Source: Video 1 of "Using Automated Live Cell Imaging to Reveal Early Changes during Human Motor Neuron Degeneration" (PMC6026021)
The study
The authors make motor neurons from human embryonic stem cells, grow them on a feeder layer of primary mouse glia in 96-well plates, and film them for about two weeks in an automated incubator microscope. They follow individual neurons with and without trophic factors, measuring features such as cell body size, neurite length and number of nodes (places on the cell body from which neurites project).

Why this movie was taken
It is an example of the single-cell tracking software applied to a motor neuron. The cells are the H9-Islet1::GFP line, in which GFP is controlled by Islet1, a motor neuron transcription factor; fluorescence is shown in grey. A green dot drawn by the software marks the centre of the cell body and a red line marks its path over time. Single panel, 10× objective, one image every 6 h for 14 days (about 55 frames). No clock or scale bar is visible in the first and last frames, and the caption does not state the trophic factor condition.

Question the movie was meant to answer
Can a single motor neuron be identified and followed through the recording, and how do its position and shape behave over that time?

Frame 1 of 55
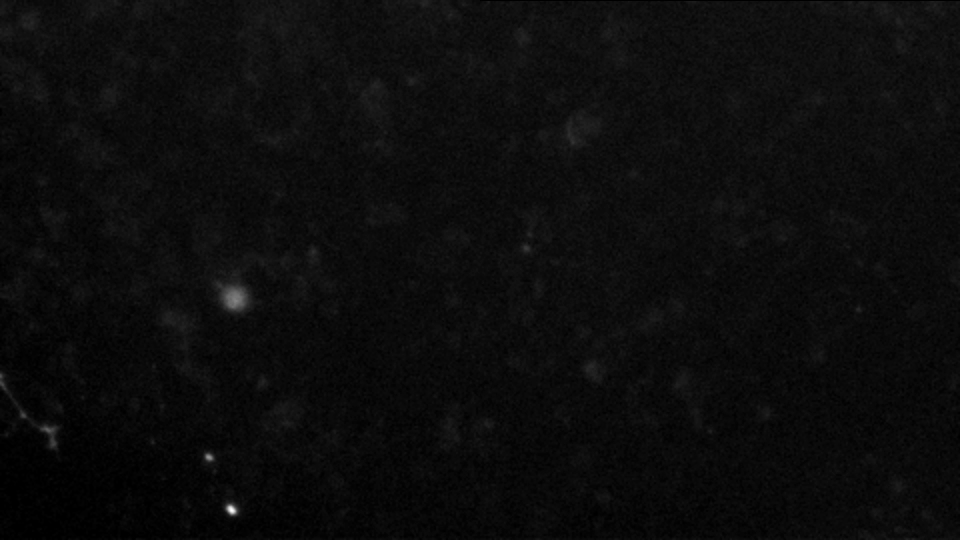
Human motor neurons made from embryonic stem cells are settling on a bed of mouse glia, which supply adhesion, metabolic support and secreted survival factors. Islet1, a transcription factor that helps specify motor neuron identity, controls GFP here, so the signal reports reporter expression as well as the shape of any cell filled with GFP; the glia carry no reporter and stay essentially unseen. A healthy motor neuron normally anchors its cell body and extends neurites by growth cone advance, with actin pulling at the tip and microtubules consolidating the shaft behind. Because neurons do not divide, one cell can in principle be followed for two weeks, and the experiment asks whether its position, cell body and neurites hold steady or fail.

The culture looks early, with little GFP. One rounded cell body glows with at most a short, faint projection, so it is probably a freshly plated neuron yet to polarise, though a rounded dying cell would look similar. A neurite with a branched or swollen end reaches in from a cell outside the field, showing that some neurons have already grown processes. The small compact spots are probably debris or shrunken cells, and the faint patches may be glial autofluorescence or weakly expressing cells. No cell is yet marked by the tracker, and the central region holds no clear neuron.

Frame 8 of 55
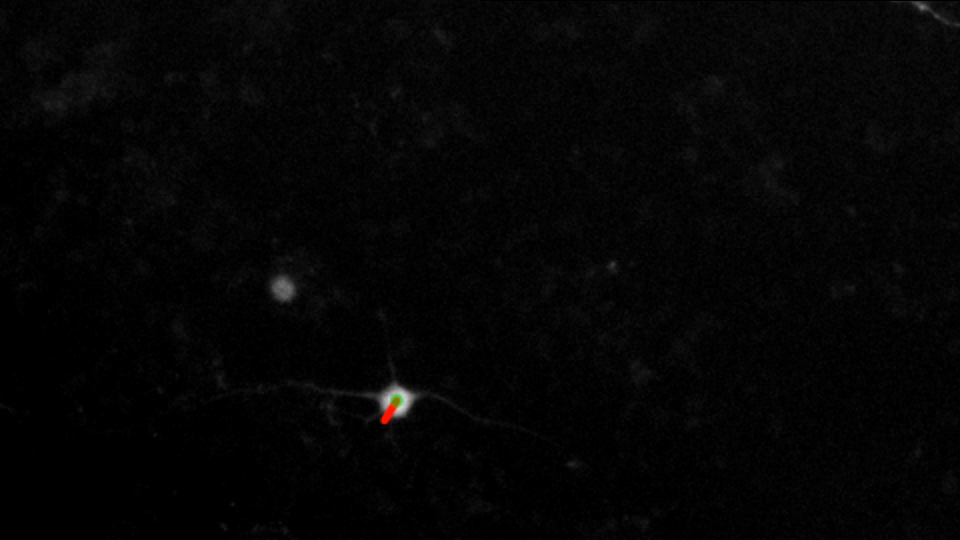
A motor neuron has become visible through rising Islet1::GFP and is building its arbor on the glia. Nothing there looked like a neuron until a cell body with a stubby process appeared about 12 h ago, dimmer than the nearby rounded cell. Its peak signal nearly doubled within 6 h and is now about 2.6 times the first value, while the rounded cell did not climb. Such a rise fits reporter onset and GFP build-up in a neuron already lying there unseen, although it may also have crawled in while brightening. It then became multipolar, and within the last 6 h its two opposing neurites lengthened markedly, one ending in a bright tip that is probably a growth cone. Such extension fits actin-driven tip advance followed by microtubule consolidation, while the shorter processes around the cell body seem to be remodelling. The axon cannot yet be identified.

The tracker now follows this cell body. Its short path is mostly real movement, roughly two-thirds of a soma width, because the surroundings hardly moved.

The other rounded cell has kept its size and grown no neurites in about 42 h, so my earlier "yet to polarise" reading now looks doubtful; it may be failing or dead.

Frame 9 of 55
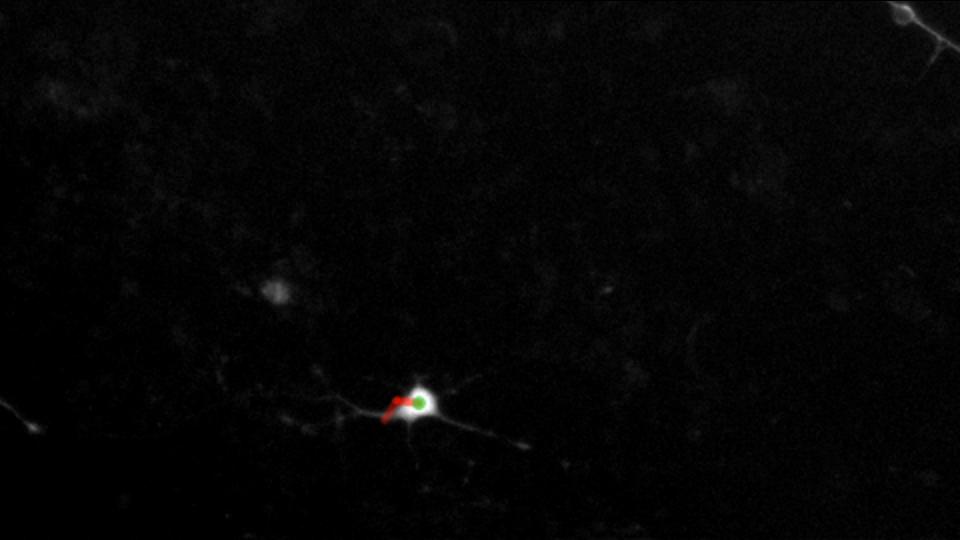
The motor neuron is moving its cell body while rebuilding its arbor. The soma has shifted by most of its own width along its neurite axis; the neighbouring rounded cell did not shift with it, so this step is real movement, not drift. The soma now tapers toward the neurite behind it, which fits translocation, probably by pull from the leading neurite or actomyosin push from the rear.

The leading neurite is shorter and straighter despite the soma's approach, so its tip has pulled back and now ends in a swelling, either a growth cone or a retraction bulb. The opposite neurite has lost visible reach but now forks near the soma. The upper process has shrunk to a stub, and the lower one is clearer. This looks like trial and error in a young neuron rather than degeneration, since the soma stays bright and intact.

An outside neuron's neurite tip has advanced into the field, while the rounded cell has faded and become irregular, further supporting failure.

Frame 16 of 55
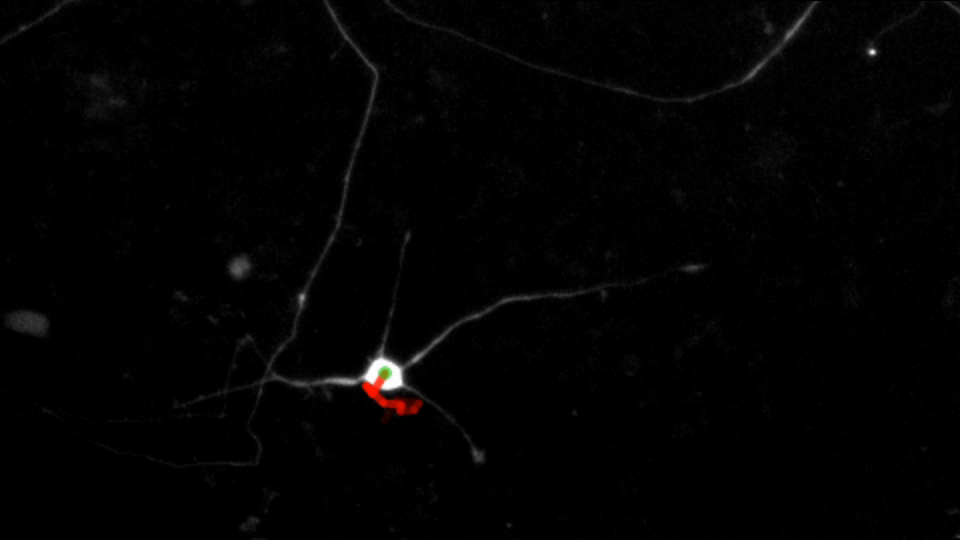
The motor neuron has passed from trial-and-error outgrowth to a sparser, more polarised arbor over about 42 h. Its upper process shot out, had all but vanished 6 h later, and is now long again; such fast swings fit actin-driven extension before microtubules stabilise a shaft. Several short branches were pruned, leaving about four main neurites. The one now reaching farthest began as a forked process, lost its side branch and kept extending to a probable growth cone; it is the best axon candidate, though no axonal marker confirms this.

The soma reversed course, tapering into the opposite neurite as that thickened, then rounded up again. This was probably traction from a well-anchored neurite, so my earlier "leading neurite" did not set a lasting direction. In the last 6 h it moved about half its width toward the axon candidate; the upward part of that step is nearly all field drift.

A neurite from outside raced in, turned, and crossed this arbor. It may provide adhesion there, but a synapse cannot be inferred. The rounded cell still has no neurites, has lost about a third of its signal and area, and in the last 6 h slipped by about its own width relative to the field, as a loosely attached, failing cell might.

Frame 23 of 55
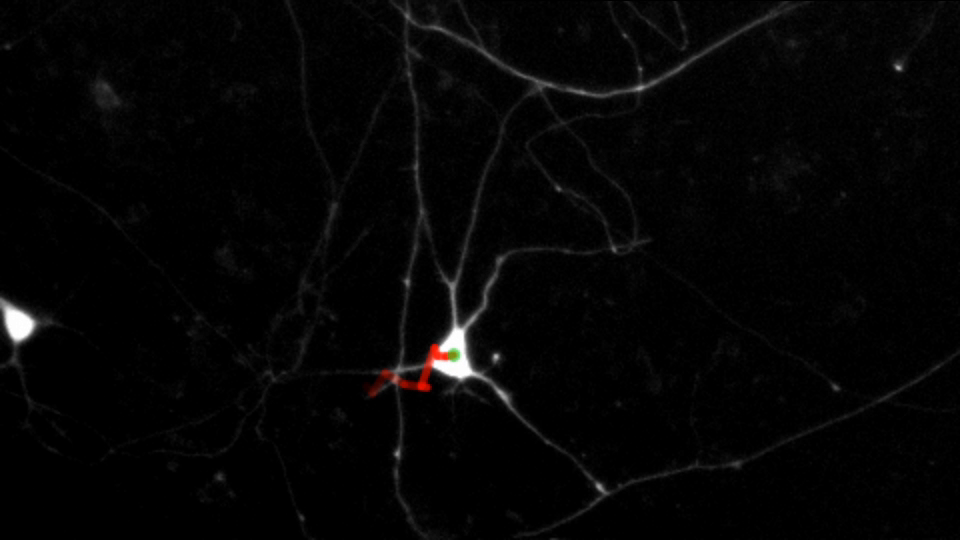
The motor neuron is still exploring rather than settled, but it now does so within a growing network of neighbours' neurites. Its soma first moved away from its former long anchoring neurite, which thinned but still spans to the outside neurite it had crossed; it then stretched into the upper neurite and is now multipolar again. A net move of nearly two soma widths exceeds field drift and fits traction shifting between neurites.

The lower neurite shot out and thickened within 12 h, then met an incoming outside neurite, yet 6 h after that meeting it had gone. It regrew within the last 6 h to meet the outside neurite again, which probably offers an adhesive track; first contact alone did not hold it. Two upper branches now share a stem and run up among other neurites, suggesting fasciculation; synapses cannot be judged. My axon candidate alternately extended and withdrew and is now shorter and kinked, so that assignment is weaker.

A dim oval cell at the field's edge brightened stepwise and now bears neurites, probably through rising reporter expression, though migration into view is possible. Dim, rounded cells are therefore not necessarily dying, although the one nearer the tracked soma faded from view.

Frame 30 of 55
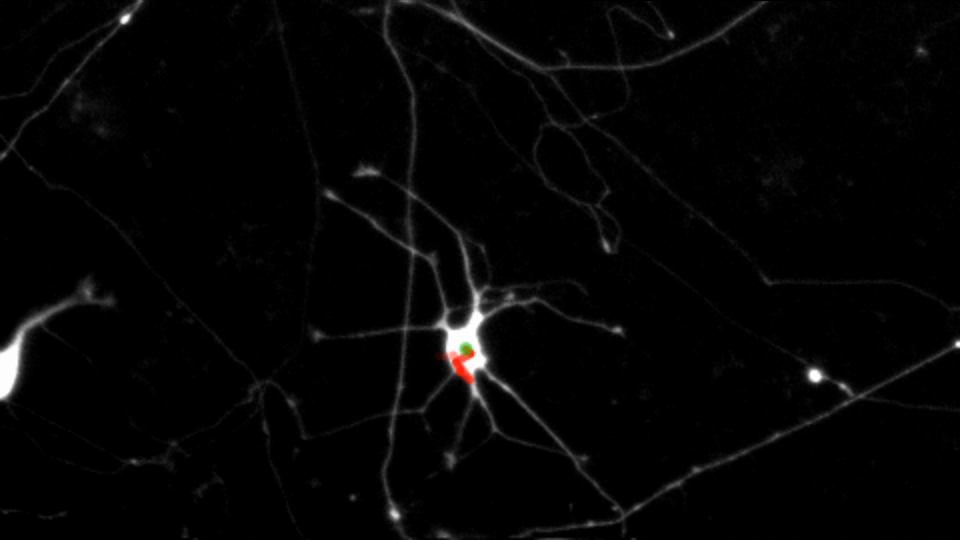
The motor neuron has dismantled most of its sparse arbor and rebuilt it as a many-branched one, but it kept one old neurite. Within 6 h its shared upper stem and kinked neurite, my former axon candidate, had largely withdrawn, so I drop that assignment. Short processes then sprouted around the soma, making it strongly multipolar, and several later lengthened. About seven now leave the cell body, many ending in flared tips that look like growth cones.

Turnover was unequal. The lower neurite held its junction with the outside neurite for about 24 h and thickened, then thinned and withdrew within 12 h; a new process has since reached that junction. The thin left neurite, the former anchoring one, is present in every image, and its far contact has been drawn into a sharp kink, suggesting adhesion under tension. The fast swaps fit actin-led exploration, while these longer-lived neurites probably gained more microtubule support. The bright, intact soma argues against degeneration.

The soma wavered but stayed within about one cell width, perhaps because neurites pulling in many directions balance their traction. The long neurite beside it persists without joining it and is probably a passing neighbour's process, offering a track.

At the field's edge, the other neuron went from multipolar to elongated, with a thick process ending in a forked growth cone, so it is polarising, at least for now. A rounded swelling beside a distant neurite may be a retraction bulb or fragment.

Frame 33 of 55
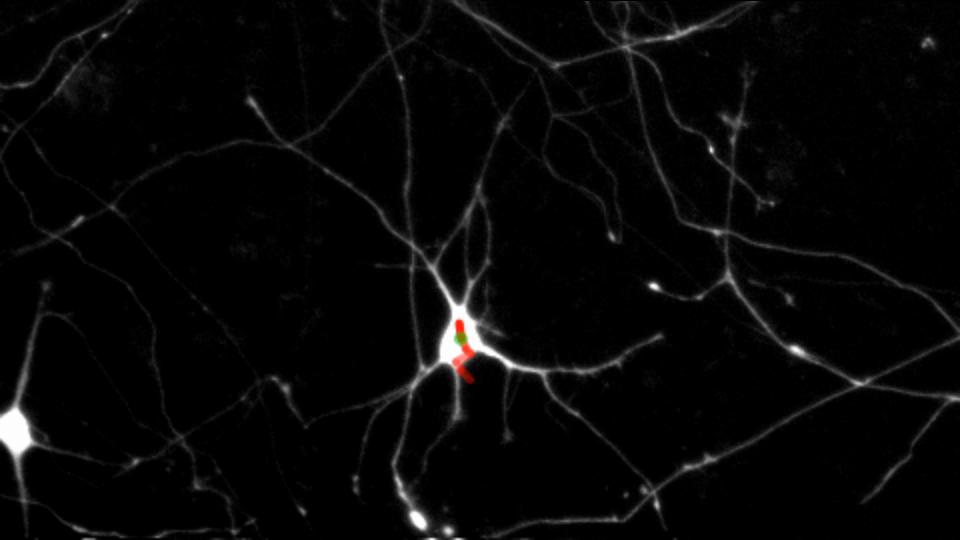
The motor neuron is converting its many short sprouts into fewer, longer neurites, partly along neighbours' processes. Its upper process reached the bundle above within 12 h, then by 6 h later looked thinner and split, so contact did not secure it. The upper-left neurite lengthened steadily and now meets a long process that came in from the side. On the lower right, the neurite that had reached the outside junction was lost within 12 h while a broad growth cone advanced on the same side; it then gave rise to two long branches within 6 h. The lower-left neurite now merges with the passing neurite, whose segment beyond the junction has thickened, suggesting adhesive zippering; a synapse cannot be inferred. Its main shaft still runs on to the kinked contact farther out, which has held throughout. The soma tapered upward, but apart from drift it moved little, as expected if opposing neurites balance their pull.

The neighbouring neuron did not stay polarised. Its thick process withdrew within 6 h while a broad lamella opened on the other side, and it is now multipolar.

The distant swelling vanished within 6 h, and branched neurites have since grown there, arguing against spreading degeneration.

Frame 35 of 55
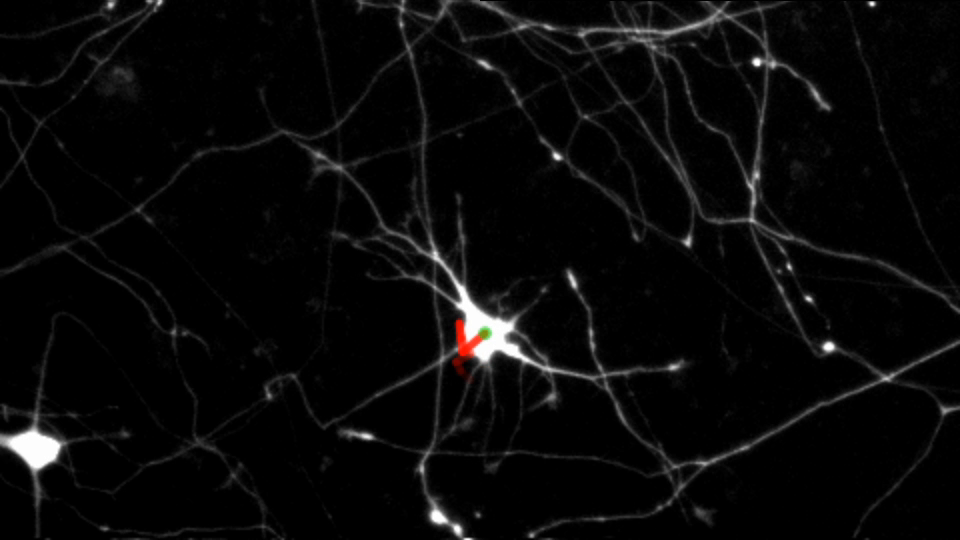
The motor neuron has gone back to heavy branching, so my reading that it was consolidating into fewer, longer neurites did not hold. Within 6 h its upper process let go of the bundle above, its upper-left neurite lost much of its reach, and about a dozen thin processes radiated from the soma. By 6 h later the upper-left side had a thick, tapering stem dividing into several branches, while the lower sprouts stayed thin, some with flared tips. Probably actin-driven sprouting is cheap and reversible, and microtubules and cytoplasm have filled mainly the upper stem. The soma is bright and intact, and most of its path here is field drift.

In the last 6 h two outside neurites with bright, probable growth cones advanced from the lower bundle, one crossing a neurite of this cell. The passing neurite's thickened segment has thinned, so zippering there was transient at best. One distant neurite looks beaded, which could mean varicosities or early fragmentation.

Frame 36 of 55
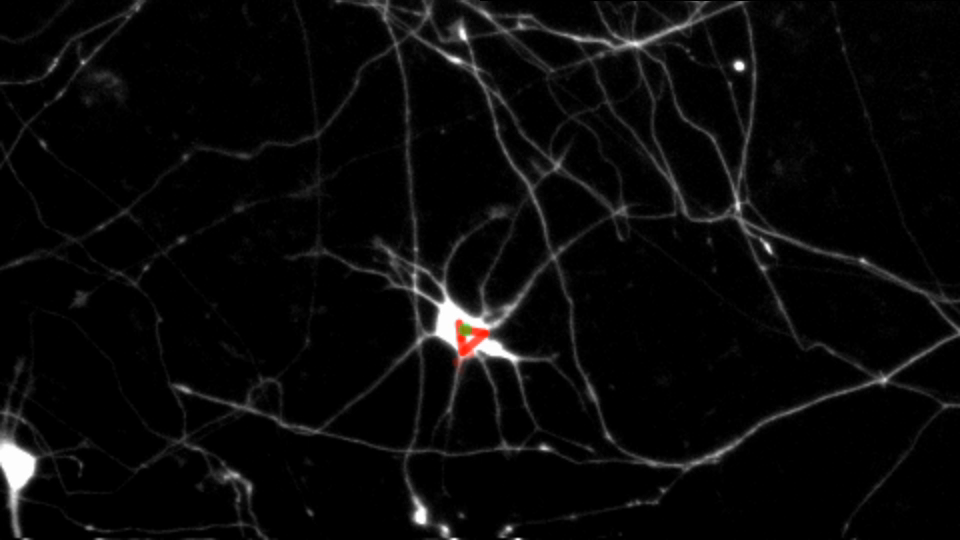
The motor neuron has redirected its arbor rather than strengthening the side that looked favoured. Within 6 h its thick upper-left stem lost much of its length, leaving shorter branches splayed close to the soma, and the long lower-right branches withdrew. Opposite, what had been short sprouts became a longer upper-right process that meets outside neurites, and two curved processes now rise beside it. My idea that the upper-left stem was being filled by microtubules therefore looks wrong, or at least the filling was reversible. The bright soma and simultaneous growth fit remodelling rather than dying back; its displacement is mostly field drift.

Outside neurites advanced faster: one from the lower bundle gained several soma widths to a bright, probable growth cone near the neighbouring neuron, and the other seems to have crossed to the upper network. The neighbour sprouted new processes with flared tips. The beaded distant neurite has lost most of its beads, which weakens the fragmentation reading.

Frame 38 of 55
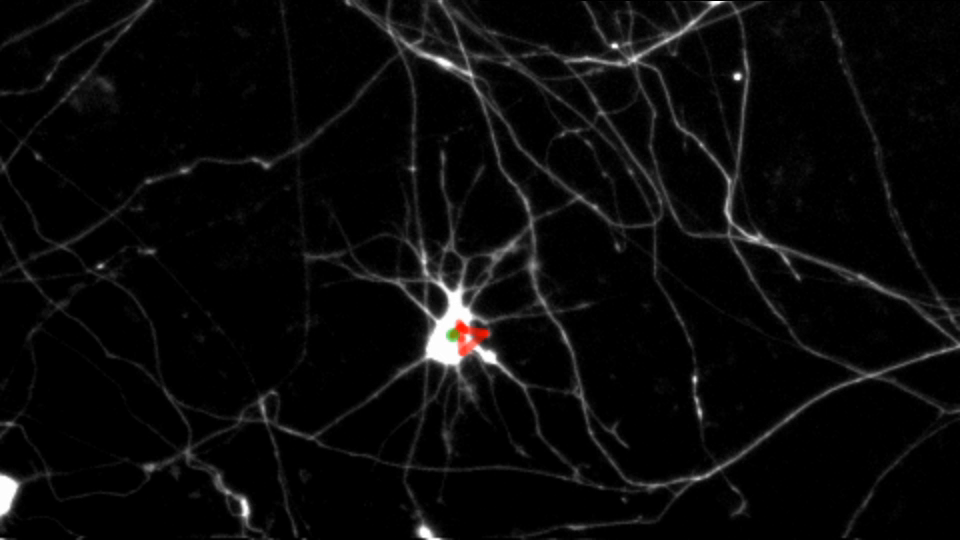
The motor neuron has kept its soma nearly in place and rebuilt a nearly radial arbor, so what I called a redirection toward the upper right was only one more swing. Within 6 h the soma tapered into a short, thick upper stem. The stem has persisted and now divides into several branches, one straight and long, while the curved process with the flared tip is gone. The upper-right process is shorter and bushier, fine sprouts fringe the lower soma, and a lower-right process reaches the bundle below. Probably actin keeps producing branches while microtubules secure few of them; the lower-left neurite, still attached to the bundle, is the exception. The soma is bright and intact, and its real displacement is only about a quarter of its width.

Outside axons or dendrites grow more persistently. The neurite beside the neighbouring neuron advanced about three soma widths in 6 h, then left the field. Another descended from the upper network and crossed the lower bundle. A third, aimed at this cell, pulled back within 6 h, so persistence is not universal.

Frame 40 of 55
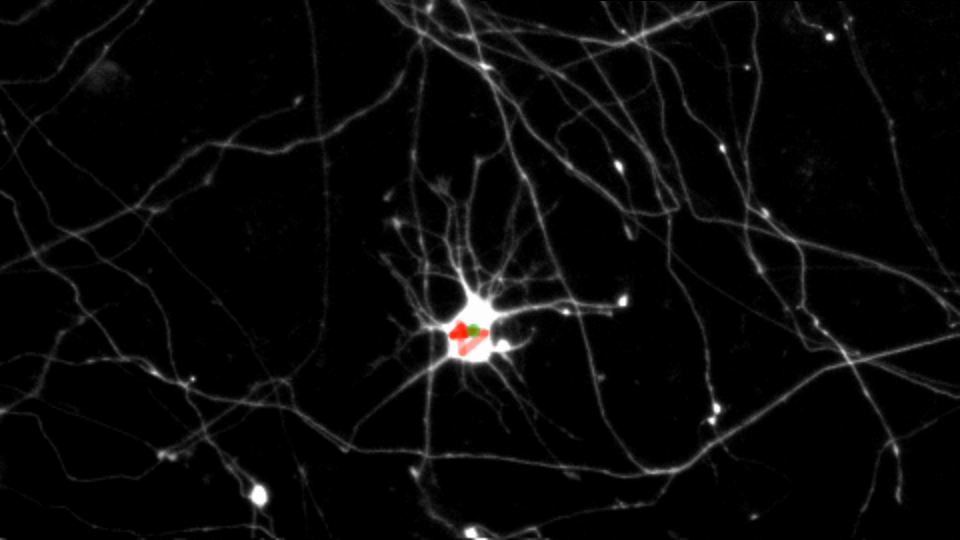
The motor neuron keeps swapping branches around a stable soma, but one neurite is now being reinforced where it stands. The right-hand process developed a bright, swollen tip within 6 h, then thickened along its shaft while reaching hardly farther. Cytoplasm and probably microtubules are filling a paused neurite; the swelling could be a stalled growth cone or a retraction bulb, so I would not call it an axon.

The upper stem was briefly absorbed into the soma, which broadened, then re-formed carrying several nearly parallel branches, one with a splayed growth cone. That corrects my impression that the stem had persisted. A thin process reached the upper network and withdrew within 6 h, another contact that failed to hold.

Outside, a neurite tip grew about three soma widths, then two, crossing the lower bundle. Other neurites carry new or rounder swellings, possibly varicosities or early dystrophy, while the tracked soma looks intact. The neighbouring neuron's soma slipped out of the field against the drift while a process in its former place stayed bright and intact, so it probably moved off rather than dying.

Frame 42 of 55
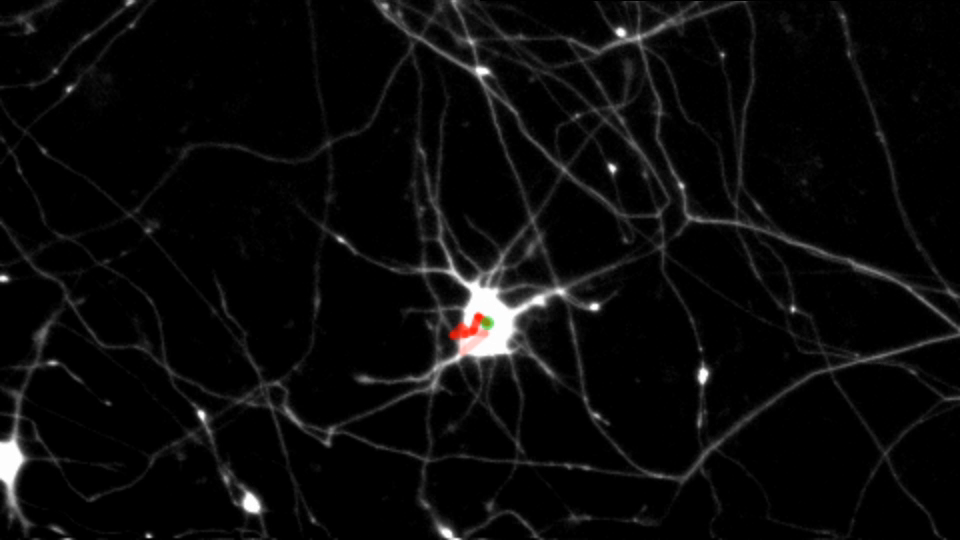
The motor neuron has converted its paused right-hand neurite into a long one, by growing past the swollen tip instead of from it. Within 6 h the shaft thickened near the soma and thin branches passed beyond the swelling; by 6 h later one ran nearly straight to the outside bundle, while the swelling sat on a short, partly withdrawn side branch. So the filling I described did precede renewed growth. The straight course suggests tension, and the soma broadened and shifted that way by roughly a third of its width, against the field drift, probably under traction. It also seems to have absorbed the bright swelling on its flank.

Upper and left-hand sprouts gave way to fewer, longer neurites, and the lower-left contact with the bundle held throughout.

At the far edge, a soma that is probably the neighbouring neuron's returned within 6 h, against the drift, and stayed, so its absence was movement rather than death. Two beads on a distant neurite were replaced within 6 h by one larger swelling nearer the upper network, perhaps a retraction bulb with a thin process still beyond it.

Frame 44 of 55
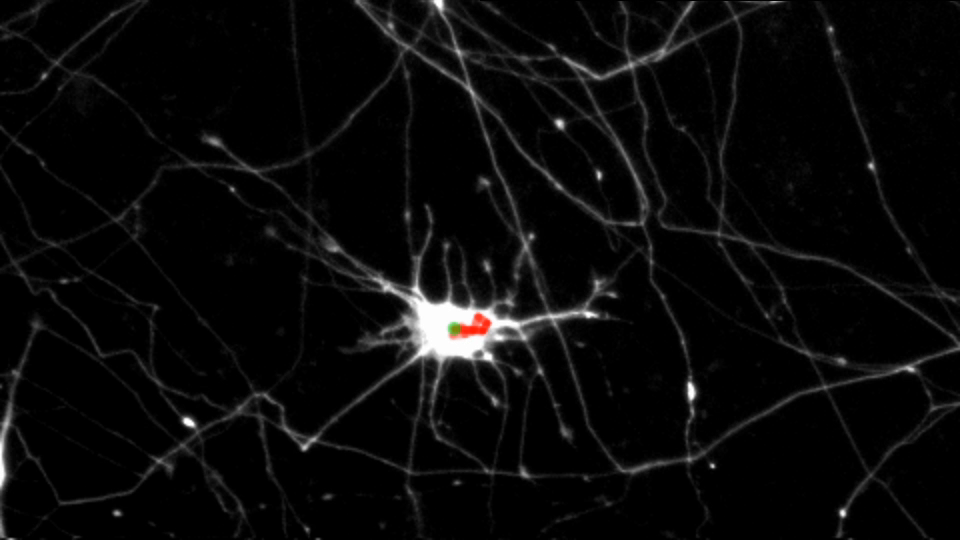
The motor neuron has withdrawn long processes and spread its cell body, so the right-hand extension I described as renewed growth did not last. That neurite was still long and smooth at 6 h, while two curved upper stems and a web of side branches filled out. By 12 h it ended nearer the soma in a forked, thick tip, and most upper branches were short stalks, several with knobbed ends. On the opposite side a thick stem now carries long, closely parallel processes with flared tips, probably growth cones.

In the last 6 h the soma widened toward that stem, its outline growing by roughly 40% and its centre shifting about a third of its width beyond field drift, with a fringed margin there. Saturated GFP may exaggerate the size, but not the one-sided spread. Traction and actin-driven spreading would explain this, perhaps helped by material from withdrawn neurites; shrinkage, expected in degeneration, is not seen. The lower-left contact with the bundle still holds.

Outside, a distant neurite lost its large swelling, and a beaded process below the bundle now reads as separate spots, possibly local fragmentation. The neighbouring neuron at the edge has mostly drifted out of view.

